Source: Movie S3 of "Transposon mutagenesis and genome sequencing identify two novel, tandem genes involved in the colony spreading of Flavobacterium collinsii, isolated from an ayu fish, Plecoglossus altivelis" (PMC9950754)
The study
The authors work with F. collinsii GiFuPREF103, a rod-shaped bacterium isolated from the gills of a diseased ayu fish. They make transposon insertion mutants and examine their surface properties, biofilms and movement. Bacteria of this group have no flagella or type IV pili; they can move over surfaces by gliding.

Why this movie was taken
It shows mutant FTN26, with a transposon in lbp26 (Flavo103_17390), predicted to encode a lipopolysaccharide biosynthesis protein. Cells grown overnight in MCP broth at 20°C were put into a tunnel slide (glass slide, coverslip, double-sided tape), left 3 min and filmed at 20°C. Single-panel phase contrast, no fluorescent marker: cells are dark on grey. Printed clock 00:00 to 01:00 (60 s), 61 frames, about 1 s apart. Scale bar 50 µm.

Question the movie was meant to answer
How do individual cells of this mutant behave on glass: do they move, how fast, and in what directions?

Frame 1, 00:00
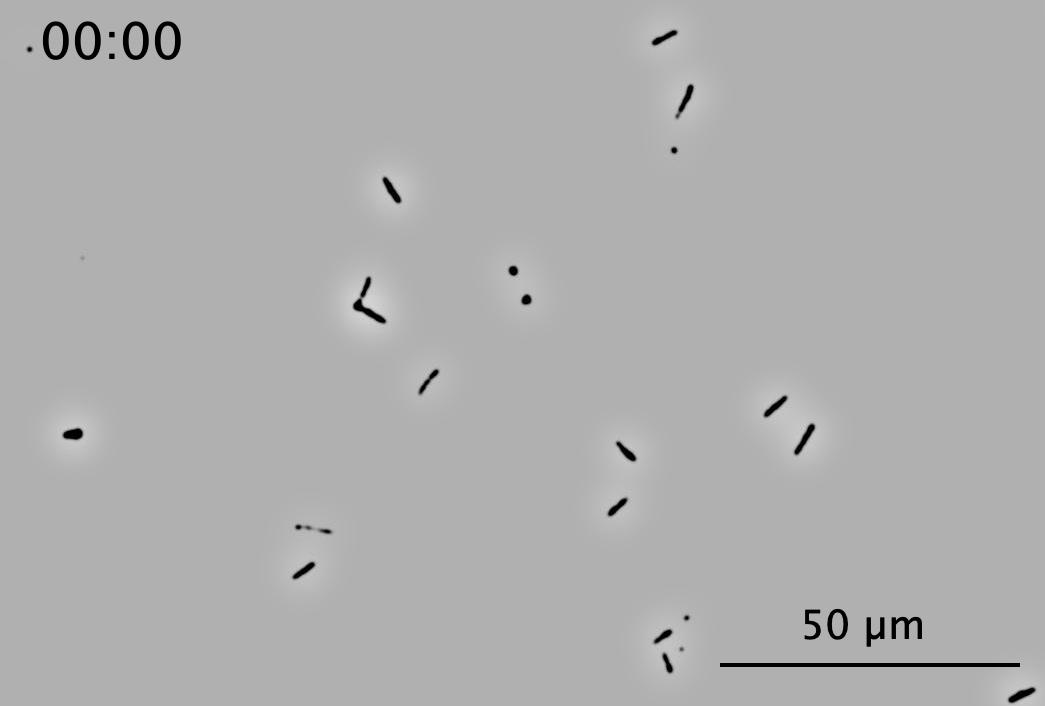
These *Flavobacterium collinsii* cells are Gram-negative rods with neither flagella nor type IV pili, so any travel across the glass should come from gliding. In the relative *F. johnsoniae*, a motor driven by the proton motive force carries adhesins such as SprB along a looping track on the cell surface (PMC8986121). When an adhesin grips the glass, the cell body slides the other way along its long axis, typically at one to a few µm per second. The type IX secretion system exports these adhesins.

FTN26 probably keeps this motor but makes altered lipopolysaccharide, the sugar-bearing lipid of the outer membrane's outer leaflet. That could change how the surface, or the adhesins moving over it, holds glass. The movie asks whether such cells still glide, how fast, and which way.

After three minutes' settling, about fifteen rods, mostly 4–6 µm long, lie sparsely at mixed angles, so most can be followed individually. One near the centre narrows at its middle, which could be a division site or just uneven height above the glass; two others meet in a V. The round bodies could be rods standing on end or rounded cells, and the faint, beaded one may be damaged or partly out of focus. A single frame cannot show which cells are attached or moving.

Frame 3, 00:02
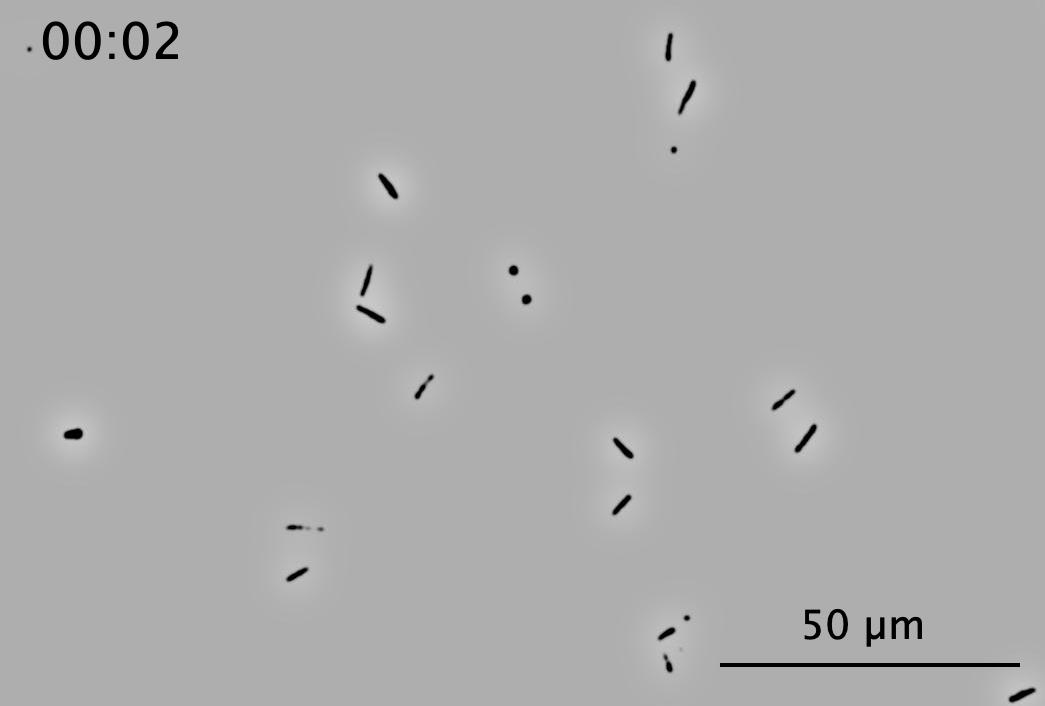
The mutant glides: several rods slide along their own long axes, so lbp26 disruption has not abolished motility. Over two seconds, one rod of the side-by-side pair, the faint beaded cell, its neighbour and the narrowed central rod each travel about 1.3–1.7 µm (roughly 0.6–0.8 µm/s), the central rod almost entirely in the first second. Others creep about 1 µm or less. Cells head in different directions, which argues against drift or flow and fits adhesins pulling each body independently over the glass.

The V was contact rather than a joined pair: its upper rod slides away while the lower one stays put. The topmost rod swings some 45–50° in the last second about one nearly fixed pole, probably because adhesins grip mainly there. The round bodies and the stout cell at the far side stay in place, so they may be stuck or inactive.

The dividing and damaged readings are now weaker, since the central cell's narrowing shifts toward one pole and the beaded cell's pattern changes as it glides, probably from varying height or tilt.

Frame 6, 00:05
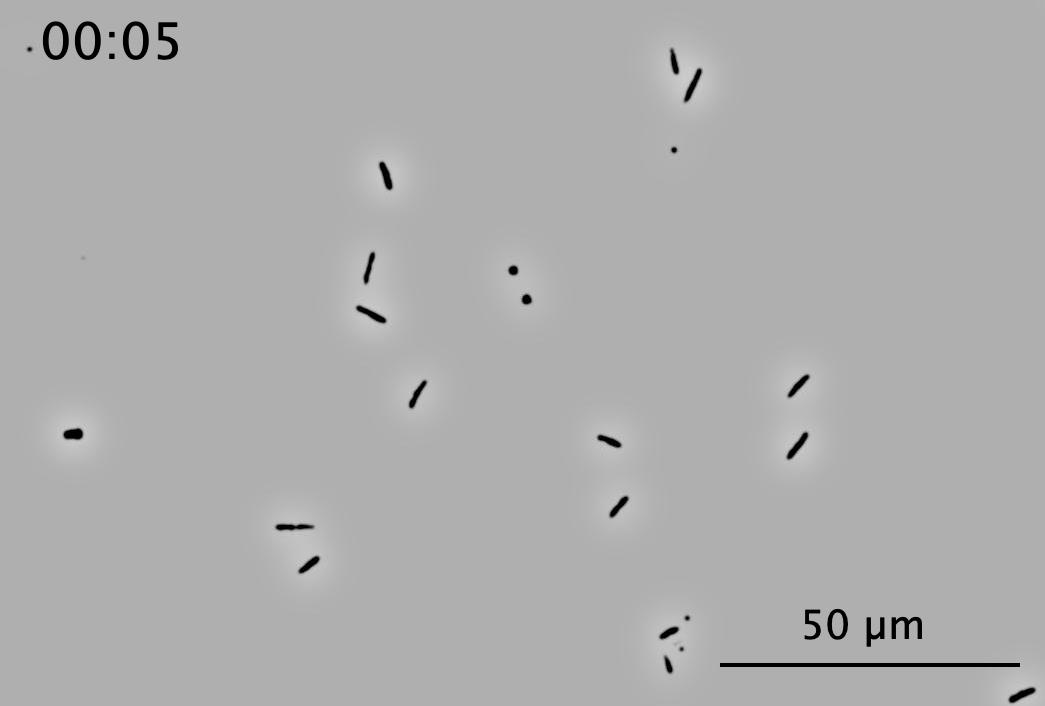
FTN26 cells keep gliding, and their drive looks intermittent and independent from cell to cell. In the side-by-side pair, the upper rod advances about 3.4 µm in 3 s (about 1.1 µm/s), while its near-parallel neighbour slides the opposite way, mostly in the last second. Most other movers cover 1.5–2.5 µm (0.5–0.9 µm/s).

The beaded cell's neighbour, which had been sliding one way until 00:02, now backs up along its axis by about 2.5 µm, at up to 1.4 µm/s. Near the centre, one rod curves by about 25° as it advances; the rod below it moves roughly half a micrometre, then backs up about 1 µm. Both backward slides are reversals without end-over-end turning, which in *F. johnsoniae* are thought to reflect which of the oppositely moving adhesins grip the glass. Uneven grip along the body would explain the turns.

The round bodies, the stout cell and the lower rod of the former V stay put.

The beaded cell now appears nearly continuous while still gliding, so the damage reading no longer holds; parts of it probably lay outside the focal plane. The central cell's narrowing has largely gone too, removing most evidence for division.

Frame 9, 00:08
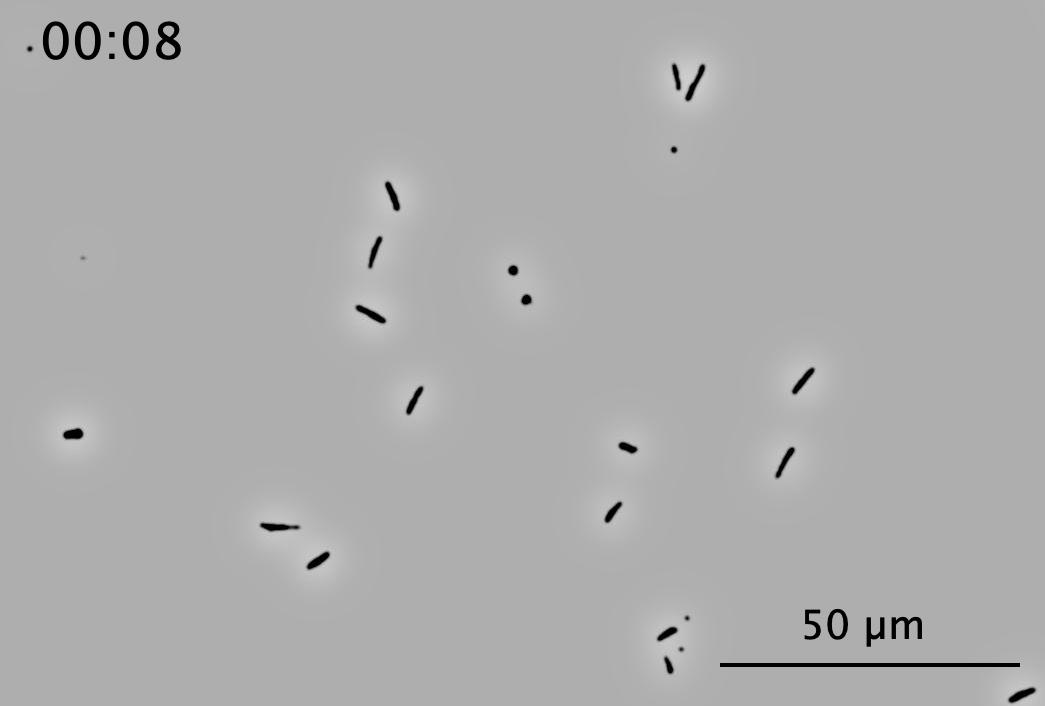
Some FTN26 rods now pivot on one pole instead of gliding, which suggests grip concentrated at one end. The upper cell of the central-right pair swings about 180° in 3 s, keeping one pole almost fixed while its body crosses to the other side. Near the upper left, a rod appears to flip over its lower pole within a second, then swings back and forth below it. With unmarked poles and 1 s sampling, a fast glide with a turn remains possible for this one. Both look shortest mid-swing or afterwards, probably tilted off the glass; this makes upright rods a plausible reading of the round bodies. The gliding motor can spin tethered *F. johnsoniae* cells, but Brownian swinging could contribute here.

Elsewhere gliding continues: the former V's upper rod accelerates to about 1.5 µm/s, and the side-by-side rods still slide in opposite directions, the lower now faster (about 1.2 versus 0.4 µm/s).

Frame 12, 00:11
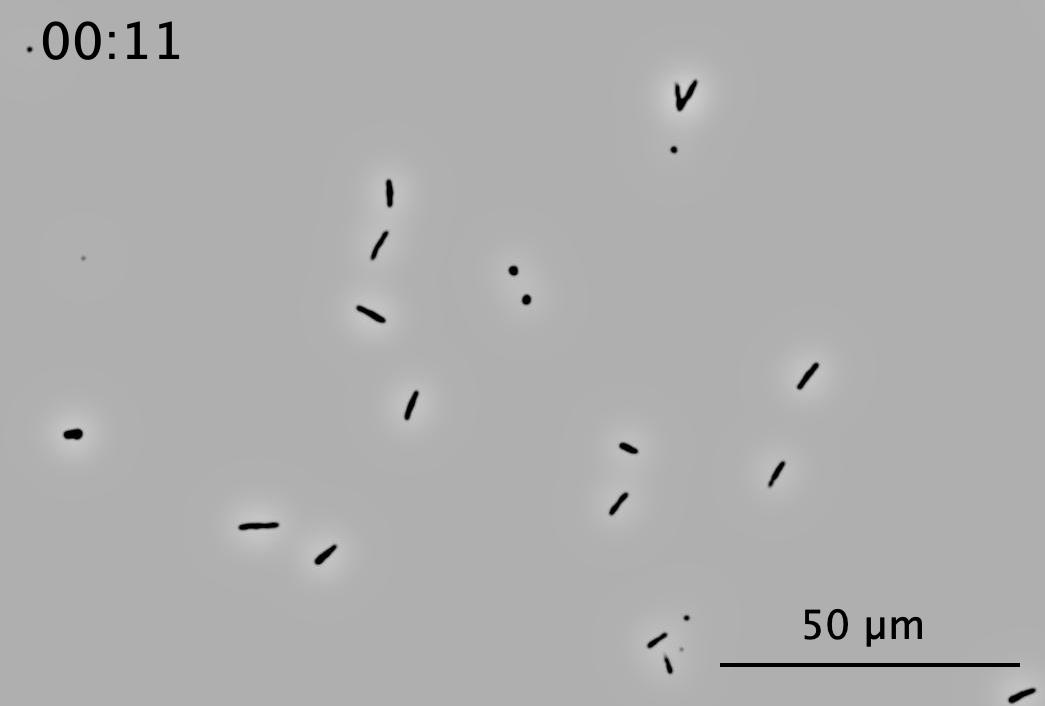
FTN26 cells are stopping and reversing within about a second, which suggests that grip on the glass can change abruptly while the motor keeps running. The former V's upper rod slides about 1.4 µm in the first second, then halts. The lower rod of the central-right pair backs up roughly 0.6 µm, then reverses and glides at 1.0–1.3 µm/s. Probably different adhesins, carried in opposite directions along the body, take hold in turn; loss of contact could explain the halt equally well.

At the top, the longer rod also reverses: it had been gliding away from the small round body but now slides back about 2 µm. The rod beside it moves the same way and the two meet at their leading poles, forming a new V. This again shows that such shapes can come from contact rather than division.

Steadier gliding continues: the formerly beaded cell averages about 1.1 µm/s while its neighbour moves roughly the opposite way at 0.5. The two pole-pivoting cells now only rock or turn by about 20°, and the round bodies and stout cell remain fixed.

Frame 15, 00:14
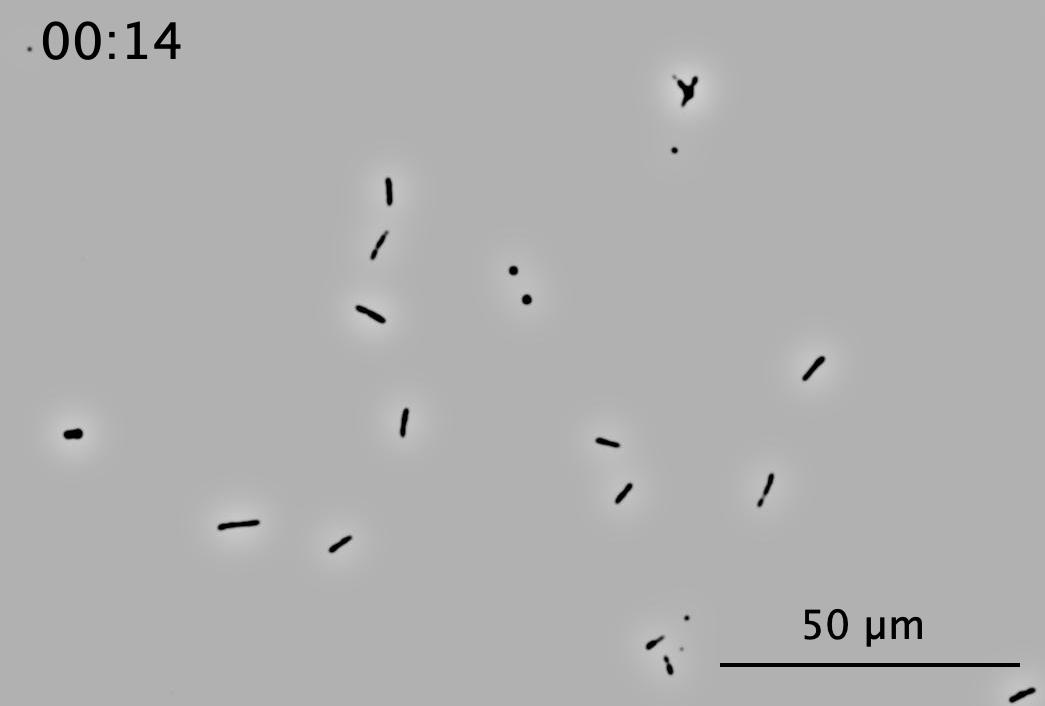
FTN26 now shows pole-anchored turning and straight gliding side by side. In the central-right pair, the upper cell stays nearly still for about a second, then swings nearly 180° over the next two, lying crosswise midway before ending on the opposite side of one fixed pole. That second half-turn supports grip at a single pole; the fast glide with a turn proposed for the other pivoter fits poorly here. The wait before such a large swing suggests motor drive through a few adhesins, although Brownian swinging remains possible. Its partner slides about 1.4 µm, then nearly stalls.

The top pair's V becomes a Y or X as the crossing point shifts up the bodies, so one rod is probably sliding over or under the other; contact has not stopped them.

The lower-left pair still move apart, both at about 1.0–1.2 µm/s. In the side-by-side pair, the lower rod keeps about 1 µm/s, while the upper covers most of its 1.7 µm in the last second. The mid-left rod speeds up from 0.8 to 1.3 µm/s. The halted former-V rod stays put but gains a pale gap, too quickly for division and probably from tilt.

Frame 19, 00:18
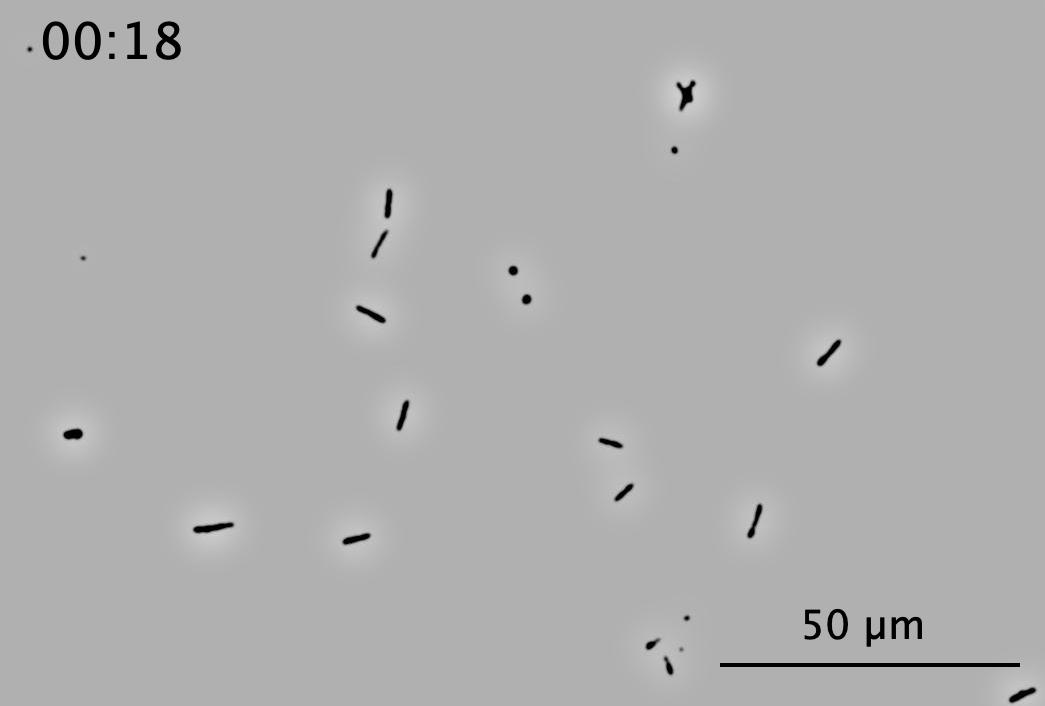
FTN26 cells keep switching between gliding, reversal and near-stall, again on independent schedules. The rod at mid-left first slides about 0.6 µm one way, then reverses and creeps back at 0.5–0.75 µm/s while turning roughly 10°. At the upper left, the rod that seems to be the earlier pivoter barely creeps for 3 s, then slides about 1.1 µm along its axis in the last second. A cell can therefore leave pole-anchored turning for gliding, probably when adhesins grip along more of its body.

The side-by-side rods still oppose each other (lower about 1.4, upper 0.9 µm/s). The lower-left long rod averages 1 µm/s; its neighbour curves about 20° and nearly stalls in the third second. The central-right pair hardly moves.

The halted former-V rod loses its pale gap without moving, supporting tilt over division. The top pair stays overlapped but shifts to an X, so at least one rod still slides. A small spot sharpens at the far left, possibly something settling or an upright cell's pole.

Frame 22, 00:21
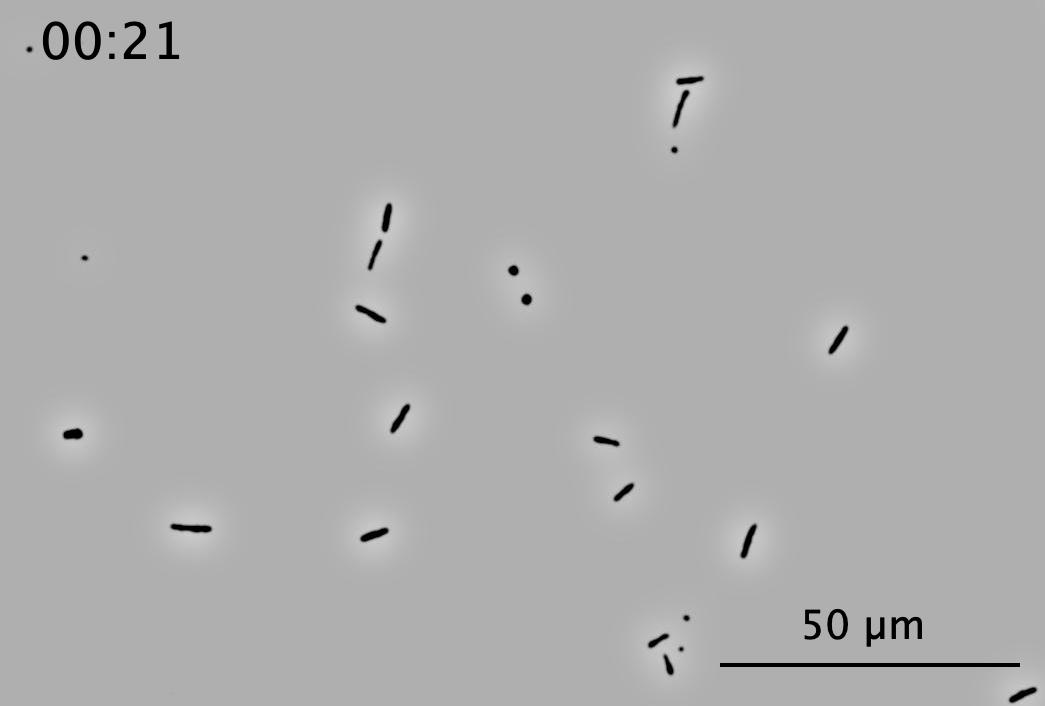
The overlapping top pair of FTN26 cells comes apart. Within a second the X opens into a T as the upper rod swings to lie almost crosswise, and the lower one keeps sliding away at just under 1 µm/s until a gap appears. Clean separation supports crossing contact over division and suggests any cell-cell adhesion was weaker than the grip on glass.

The former V's upper rod ends its ten-second halt by sliding back the way it came, at about 0.6 and then 1.1 µm/s. Its motor therefore survived the pause and now drives the cell other pole first, probably through a different set of adhesins. The rod behind it glides the same way and rocks as the two come close. The mid-left rod also reverses after two nearly still seconds, gliding about 0.9 µm while turning some 10°.

At the lower left, the neighbour that had nearly stalled glides again, from about 0.6 to over 1 µm/s, while the long rod continues the opposite way at about 1.2 µm/s, curving some 10°. The side-by-side pair still oppose each other until the upper rod nearly stalls in the last second.

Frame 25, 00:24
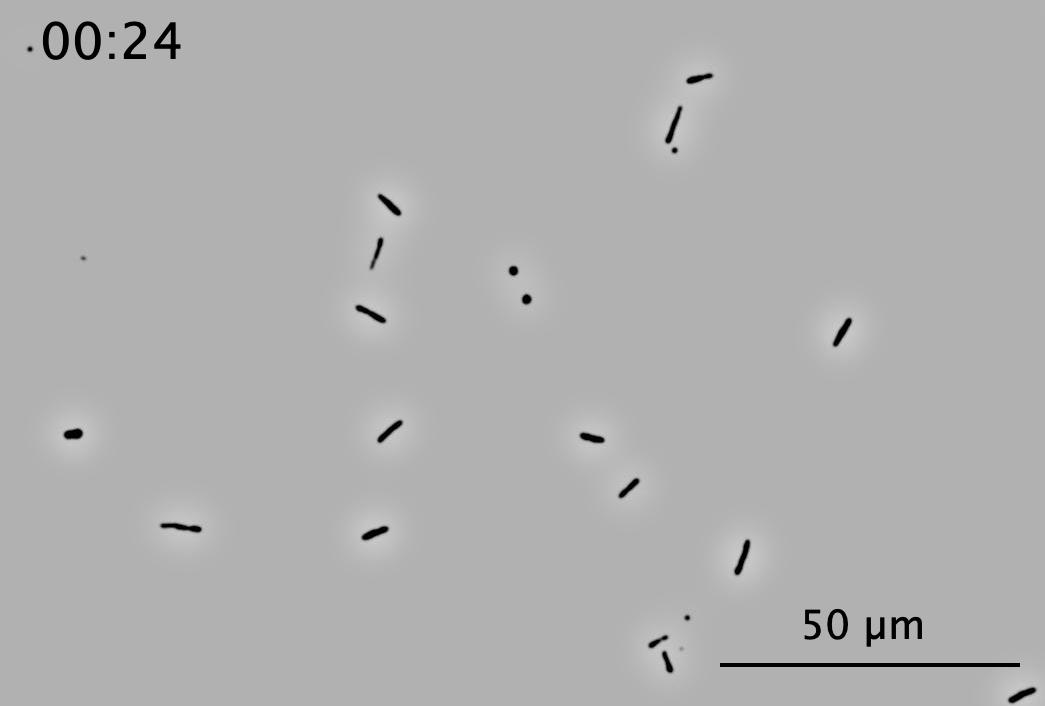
FTN26 again combines pole-anchored swinging with gliding, now within one cell. The rear rod of the upper-left file swings roughly 110° in a second around its nearly fixed trailing pole, then slides with that same pole leading, about 1.4 µm in the next second and 0.8 µm in the last. The swing has therefore exchanged its leading and trailing ends. Adhesins probably held only near that pole, then gripped more of the body along its new heading. The rod it had been following stalls for two seconds while its far end thins and fades, probably by tilting off the glass, and then backs up about 0.9 µm. Below this group, another rod turns about 20° around its lower pole, then glides at 0.8–1.2 µm/s toward that pole, the same sequence in a second cell.

The separated top rods keep moving apart. The lower one averages about 1 µm/s but slows to about 0.7 as it nears a small round body.

The lower-left long rod halves its speed to about 0.6 µm/s. A pale midbody gap comes and goes within a second, which fits tilt better than division, although this longest cell could still be constricting.

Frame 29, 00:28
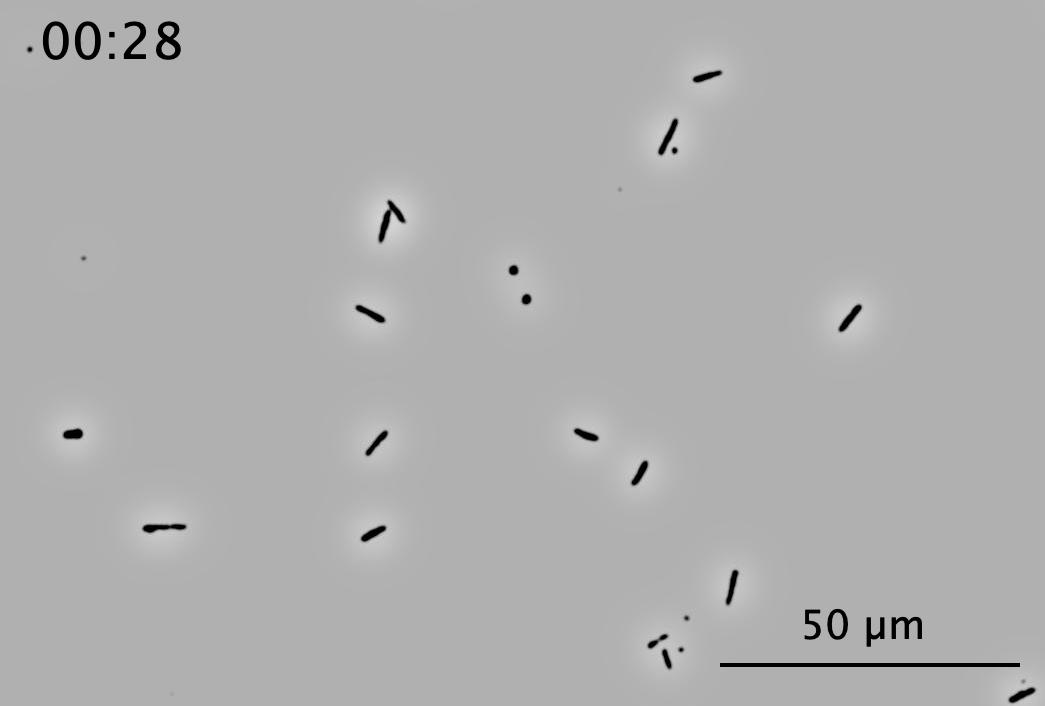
The upper-left rod that stalled with a faint end regains full traction in its new direction and glides about 5 µm in 4 s (1.2 µm/s) until its front pole meets the rear of the rod that swung earlier, where the two make a V. It has now shuttled out and back over much the same stretch of glass. Its thin, faint rear end darkens as it travels, which supports a tilted tail that has come back down to the glass. The other rod advances mostly in the first second and then nearly stalls, so the meeting probably needs no attraction between cells.

The lower top rod creeps for about 3 s beside the small round body, then slips past it by roughly 1 µm in the last second. The round body does not shift, so it slowed the rod at most briefly, and it is probably firmly stuck.

Elsewhere, the rod heading toward the bottom cluster holds about 1.3 µm/s, while the lower rod of the central-right pair drops from about 1.1 to 0.6 µm/s as it curves 15–20°. The lower-left long rod slows, then speeds up again. Its midbody narrowing recurs, so division remains possible alongside tilt.

